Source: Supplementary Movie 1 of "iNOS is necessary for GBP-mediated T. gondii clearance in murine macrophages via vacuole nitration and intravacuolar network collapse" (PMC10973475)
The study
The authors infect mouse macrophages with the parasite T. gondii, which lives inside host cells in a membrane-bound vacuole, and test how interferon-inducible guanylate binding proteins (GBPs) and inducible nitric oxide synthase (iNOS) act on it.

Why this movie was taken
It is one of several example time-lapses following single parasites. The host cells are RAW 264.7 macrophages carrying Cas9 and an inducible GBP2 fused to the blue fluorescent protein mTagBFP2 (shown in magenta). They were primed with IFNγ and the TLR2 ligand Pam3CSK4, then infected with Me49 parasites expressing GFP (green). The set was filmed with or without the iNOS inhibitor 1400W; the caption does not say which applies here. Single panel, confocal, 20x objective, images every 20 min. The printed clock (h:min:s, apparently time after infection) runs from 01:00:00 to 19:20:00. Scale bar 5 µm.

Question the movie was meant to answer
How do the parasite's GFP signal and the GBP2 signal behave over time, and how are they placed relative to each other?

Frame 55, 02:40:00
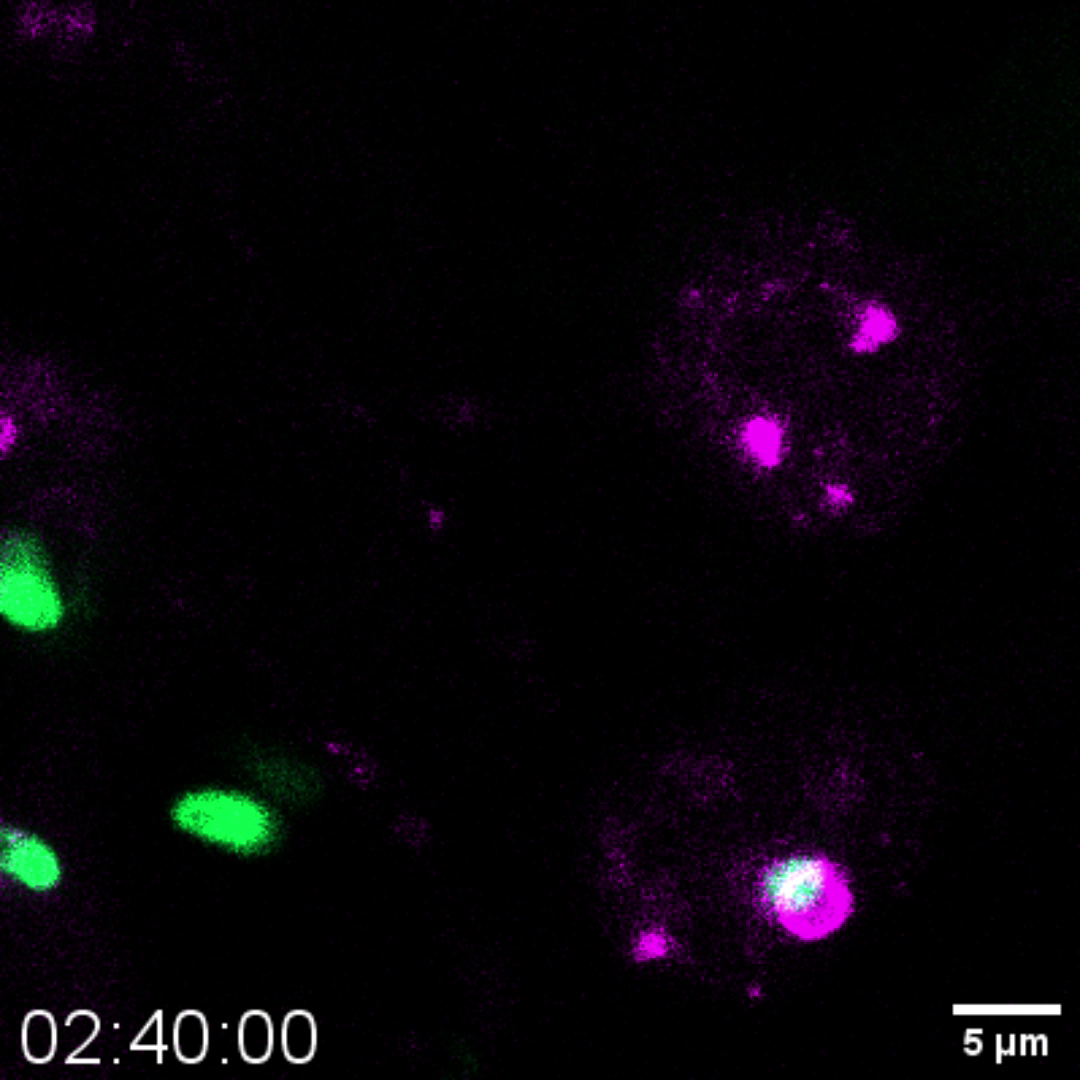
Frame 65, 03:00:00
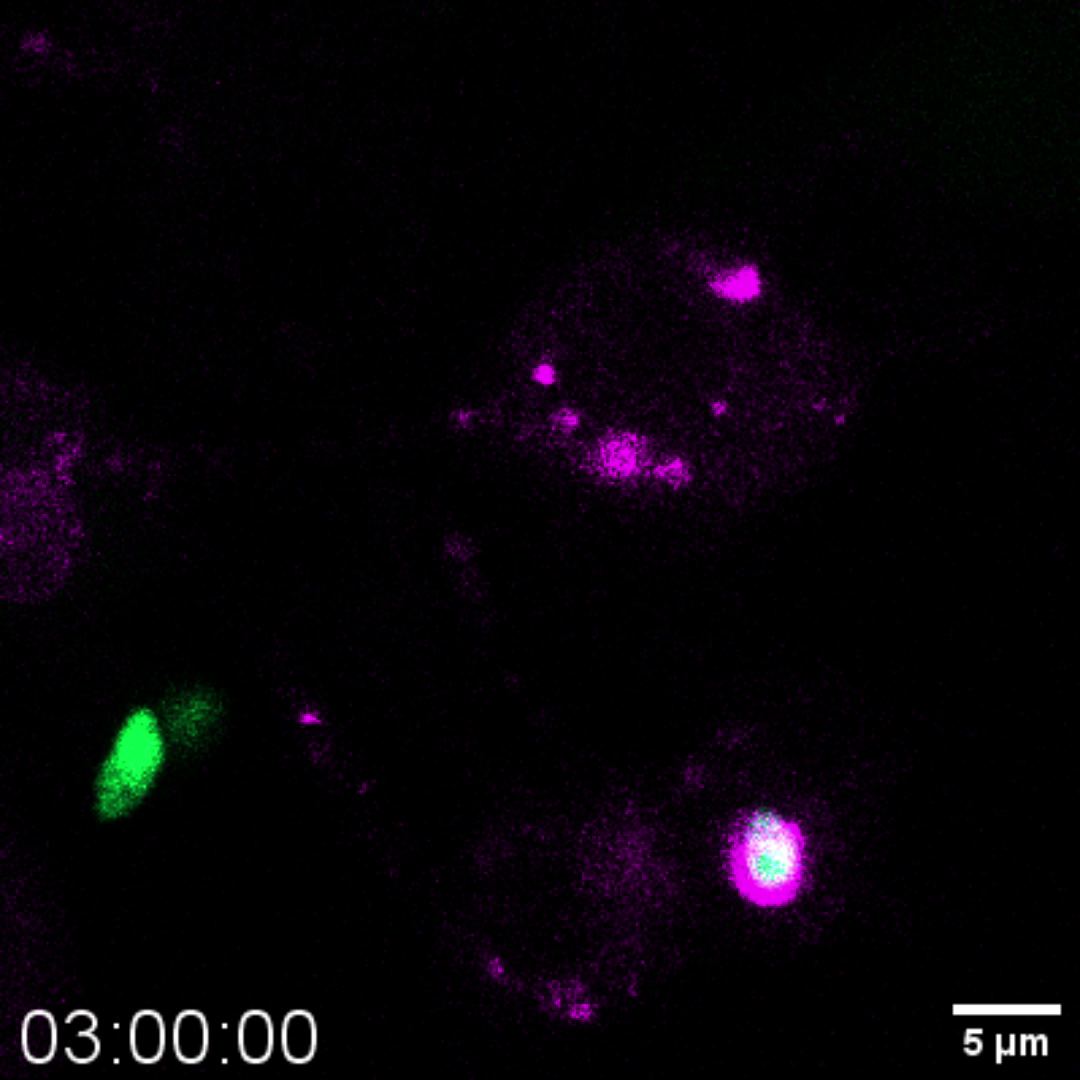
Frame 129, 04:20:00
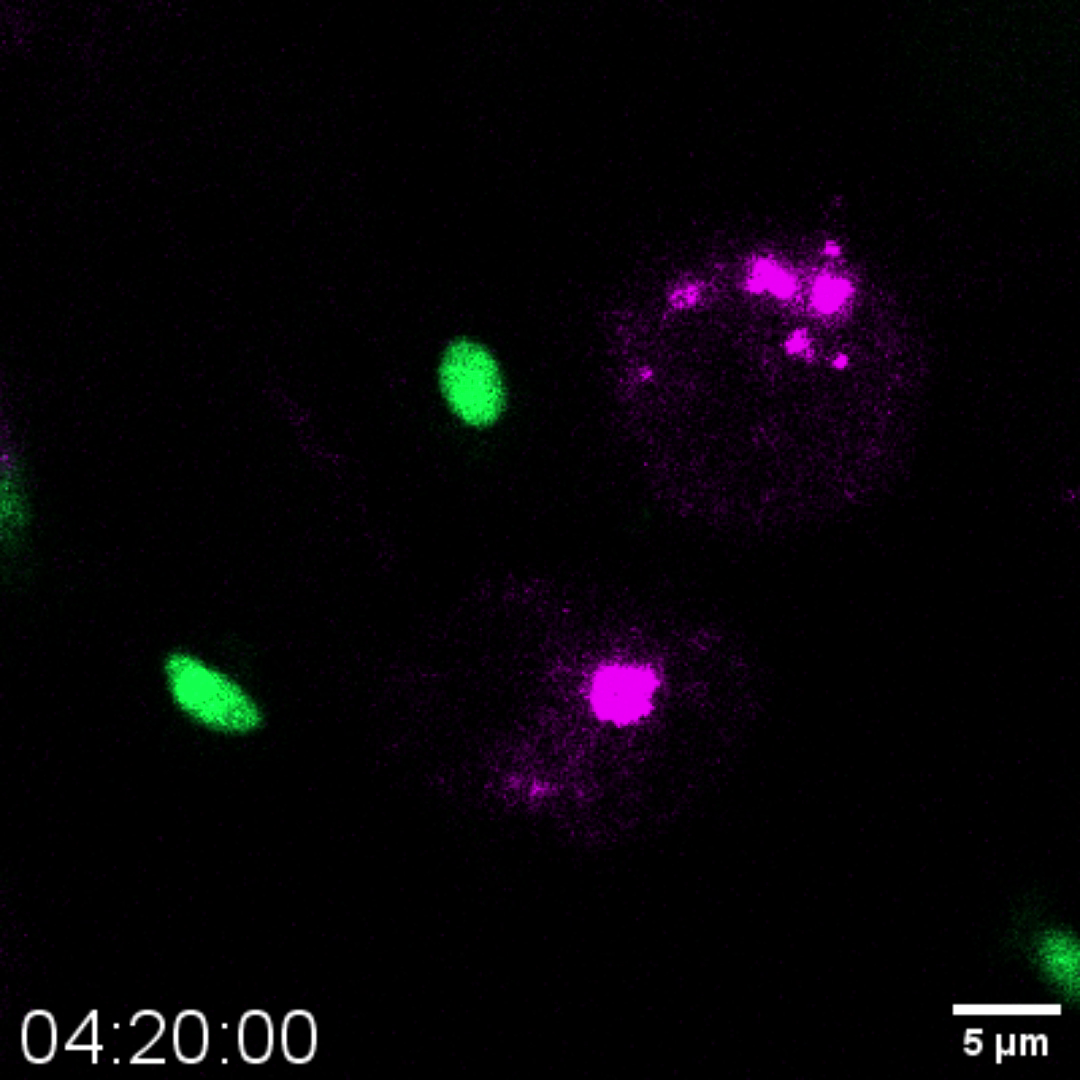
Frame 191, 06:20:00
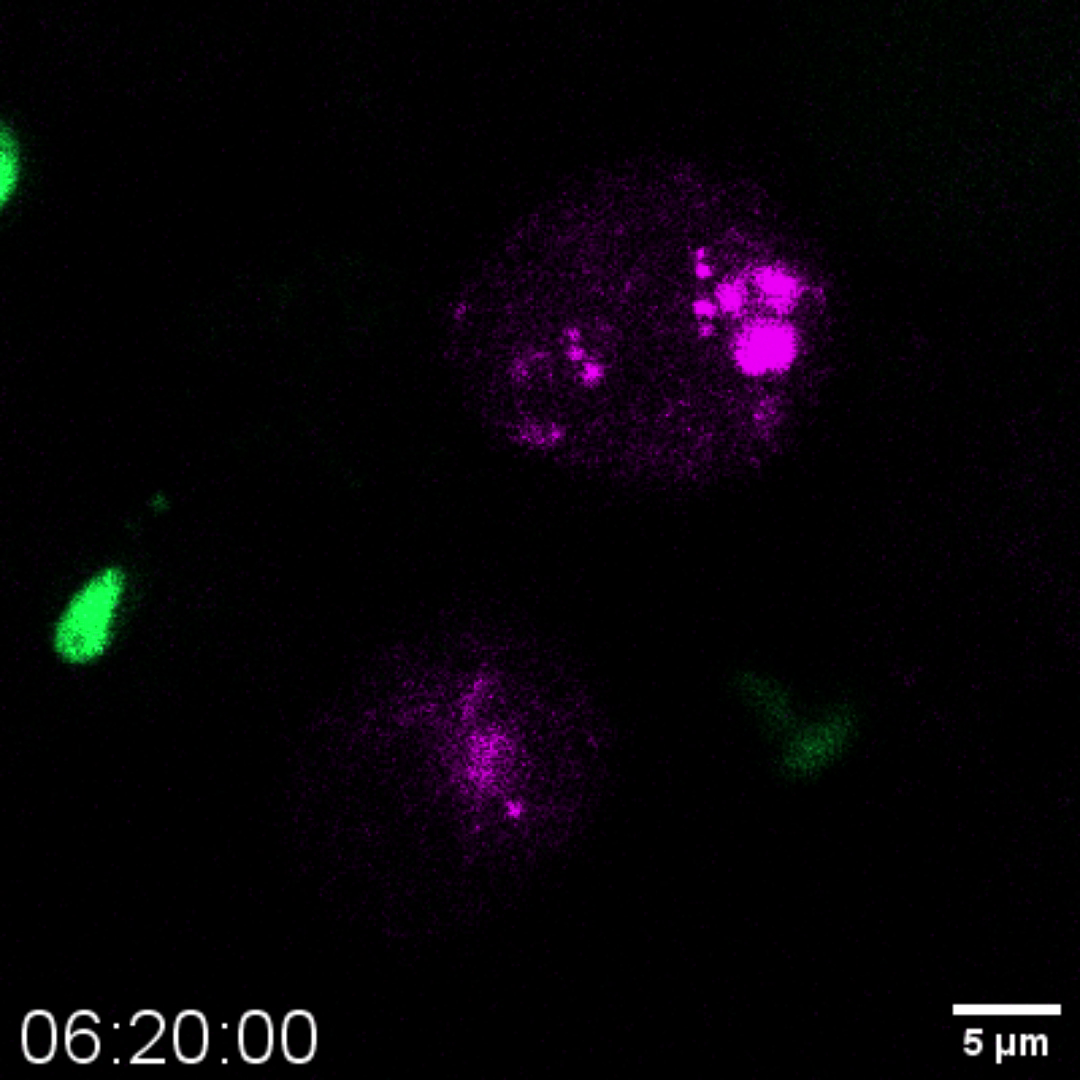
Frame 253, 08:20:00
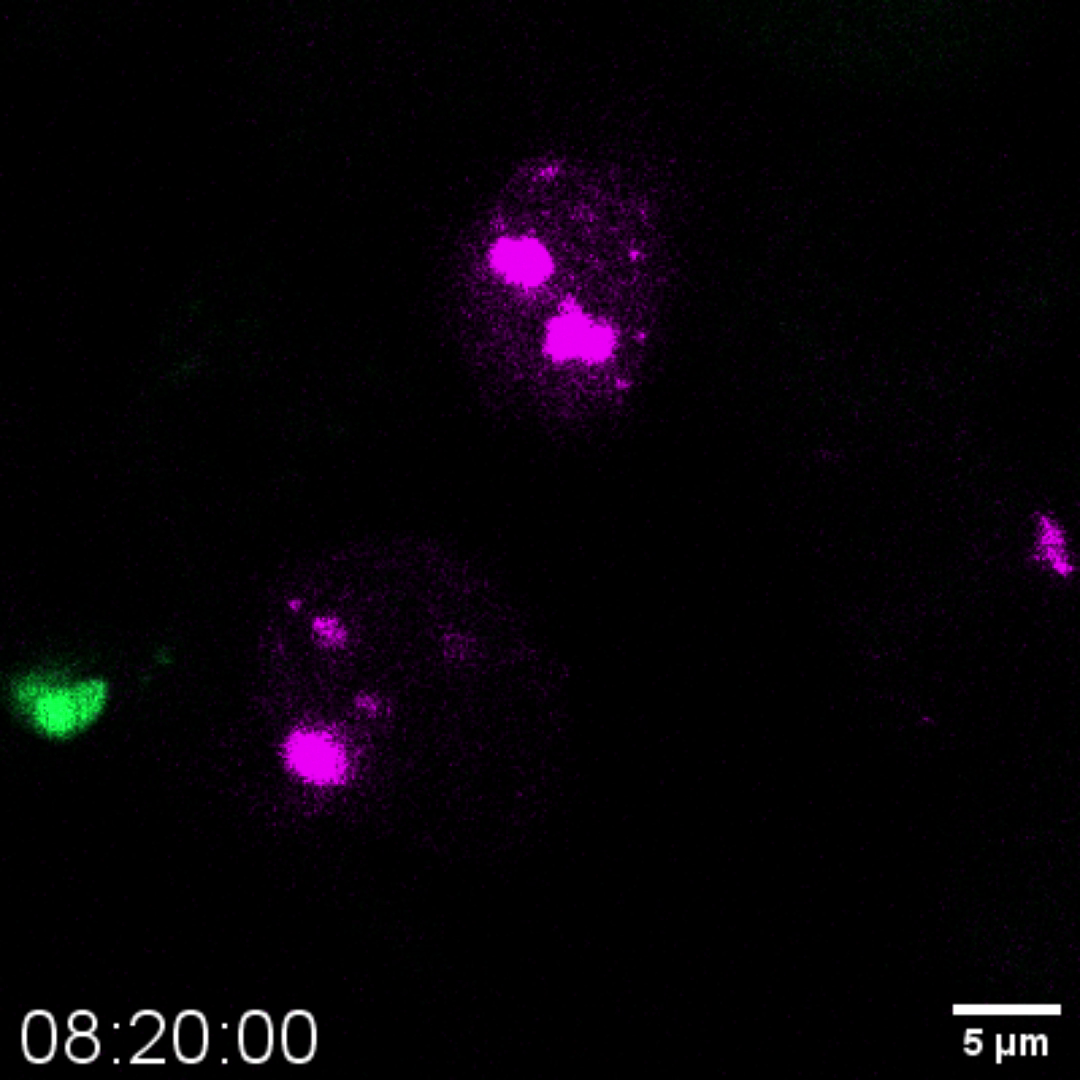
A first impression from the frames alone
Two different modes of GFP loss: confined loss inside a GBP2 coat, and spill through an uncoated host. Frames: the coated parasite still has bright GFP at 03:40 (frame 86) and none at 04:00 (frame 103), with no GFP haze around it. The uncoated oval, bright at 04:20, is replaced by a speckled GFP haze over a macrophage-sized area by 05:00 (frame 154). Knowledge: rupture of both vacuole and parasite membranes should release cytosolic GFP into the host. Inference: GFP from the coated parasite may be degraded, quenched or diluted within 20 min while the coat seals in the contents. The uncoated parasite may die by membrane rupture without local containment. If this holds in more cells, a dense GBP2 shell could contain a dying parasite as well as help open its vacuole. Alternative: a coated-parasite spill came and went between two images, or was too dilute to detect.

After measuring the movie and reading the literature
Dying parasites lose GFP in two ways
In one movie, a parasite inside a bright GBP2 shell went dark within 20 minutes with little or no spill of its green protein, while one without a visible shell was replaced by a green haze filling a cell; with one case of each, and green haze and GBP2 seen together in other cells, the shell cannot be called the cause.

The tests that would prove containment could not be run here, and the one check available went against it: in two cells, GBP2 and a green haze are found together. What follows rests on one coated and one uncoated death.

Where does a dying parasite's green protein go? The first parasite sits in a thick GBP2 coat. It is round and very bright at 03:40 and dark from 04:00 (1 of 1). Other parasites remain bright, although a false disappearance did occur at 02:20. GBP2 signal had been filling its space, and the coat shrank by about a quarter. A full spill should have lit about half of the host's pixels; 9% were lit. Against my reading, host green afterwards is slightly higher relative to a neighbouring GBP2-positive cell than before, so a weak spill is possible. Weak green next to bright magenta also appears suppressed in this file, so a faint remnant in the coat would be missed.

The second parasite has no visible coat. At 04:40 it is replaced by a smooth green haze the size of a cell, centred on its last position (1 of 1). By 05:00 this is speckled, and it then fades. I infer parasite lysis followed by host lysis, an order described in fibroblasts in PMC2629126; neither membrane is labelled here.

The proposed cause is not established. The hazed cell barely expresses the GBP2 reporter, so a coat of the cell's own untagged GBPs would be invisible (established knowledge). In Movie 4 a dense, GFP-negative GBP2 body lies within a hazed cell for hours, and at the left edge of Movie 1 a GBP2-positive cell turns hazy soon after a coated parasite was seen there. The source of neither haze is proven.

One narrower point survives. The coated parasite's host kept its diffuse GBP2, and hazes in other cells last for hours. A full spill should still have been visible, so in this single event most of the GFP probably lost its fluorescence in place. Degradation, quenching and a partial spill cannot be told apart.

The paper scores GFP loss as killing, for targeted vacuoles only; its figure of this parasite stops before the haze. I found no mention of the contrast. GBP2 entry, parasite permeability and host necrosis are known. Scoring haze in the authors' original z-stacks, only in reporter-positive hosts, would settle it.

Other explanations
1. The GBP2 coat seals in the contents: about 10%. For: 1 of 1 coated loss with little or no spill. Against: GBP2 and haze coexist in two cells. Movie 4: haze from about 06:30, with a dense GFP-negative GBP2 body clear within it 13:50-16:50 and glimpsed at the image edge earlier; not proven to be a killed parasite or the haze source. Movie 1 left cell: GBP2-positive, green 0.14 at 01:40, 1.24 at 02:00, about 1 to 04:20, after a coated round parasite at 01:20; cut by the field edge. Also the haze host of the compared parasite lacks the reporter, so 'uncoated' means only no tagged coat.
2. A weak, partial or brief spill from the coated parasite: about 25%. For: host excess over control rises from 0.05-0.07 to 0.08-0.17; clipped black; 20-min steps; one plane. Against: far below prediction, no step, and the 04:40 value (0.08) is near the earlier ones; other hazes persist.
3. Coated parasite left the plane or egressed: about 5%. For: false loss at 02:20; bright parasites appear in the field at 04:00. Against: never returns to the coat, which fills and shrinks.
4. Haze unrelated to the oval (autofluorescent or other cell): about 8%. Against: appears where and when the oval disappears, then fades.
5. Bleaching or display scaling: below 2%; neighbours stay bright.
These are not fully exclusive, since they concern two events.

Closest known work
NEAREST, PMC2629126 (opened, passages): ME49 in IFN-gamma-treated fibroblasts; vacuole rounding and rupture, parasite then permeable to host cytosolic protein, host necrosis about an hour later with sudden loss of cytosolic marker. Same: rounding, permeability, host lysis. Differs: follows host protein going in, Irga6 coat. Left as new: only the comparison of outgoing parasite GFP, one event each.
PMC4786432 (opened, passages): mGBP2 crosses the vacuole membrane and reaches the parasite membrane and, in dead parasites, the cytosol. Same: GBP2 filling the parasite space. Differs: no GFP outflow or containment in those passages.
PMC6974569 (opened, passages): mGBP7 enters the parasite after mGBP2 and membrane integrity is lost. Differs likewise.
PMC7387799 (not opened, abstract opening): states that GBPs facilitate vacuole disruption and lytic parasite killing.
PMC3635975 (not opened, abstract opening): Gbp1 recruitment and clearance in macrophages.

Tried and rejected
Bleaching and display change. Defocus at 04:00, though shown at 02:20. Ring means, contaminated by halos and haze; replaced by lit-pixel fraction with the visible haze as positive control and the upper macrophage as negative control. A red median limited to 3-40 is insensitive by construction; replaced by diffuse red outside dense bodies. Green inside and just around the coat is not usable because it is suppressed. Movie 2: uncoated parasite gone after about 11:50 without change in the existing haze, possibly out of plane; a haze starting at about 07:30 near a green body with a small GBP2 cap, which is still there afterwards. Neither supports the split.

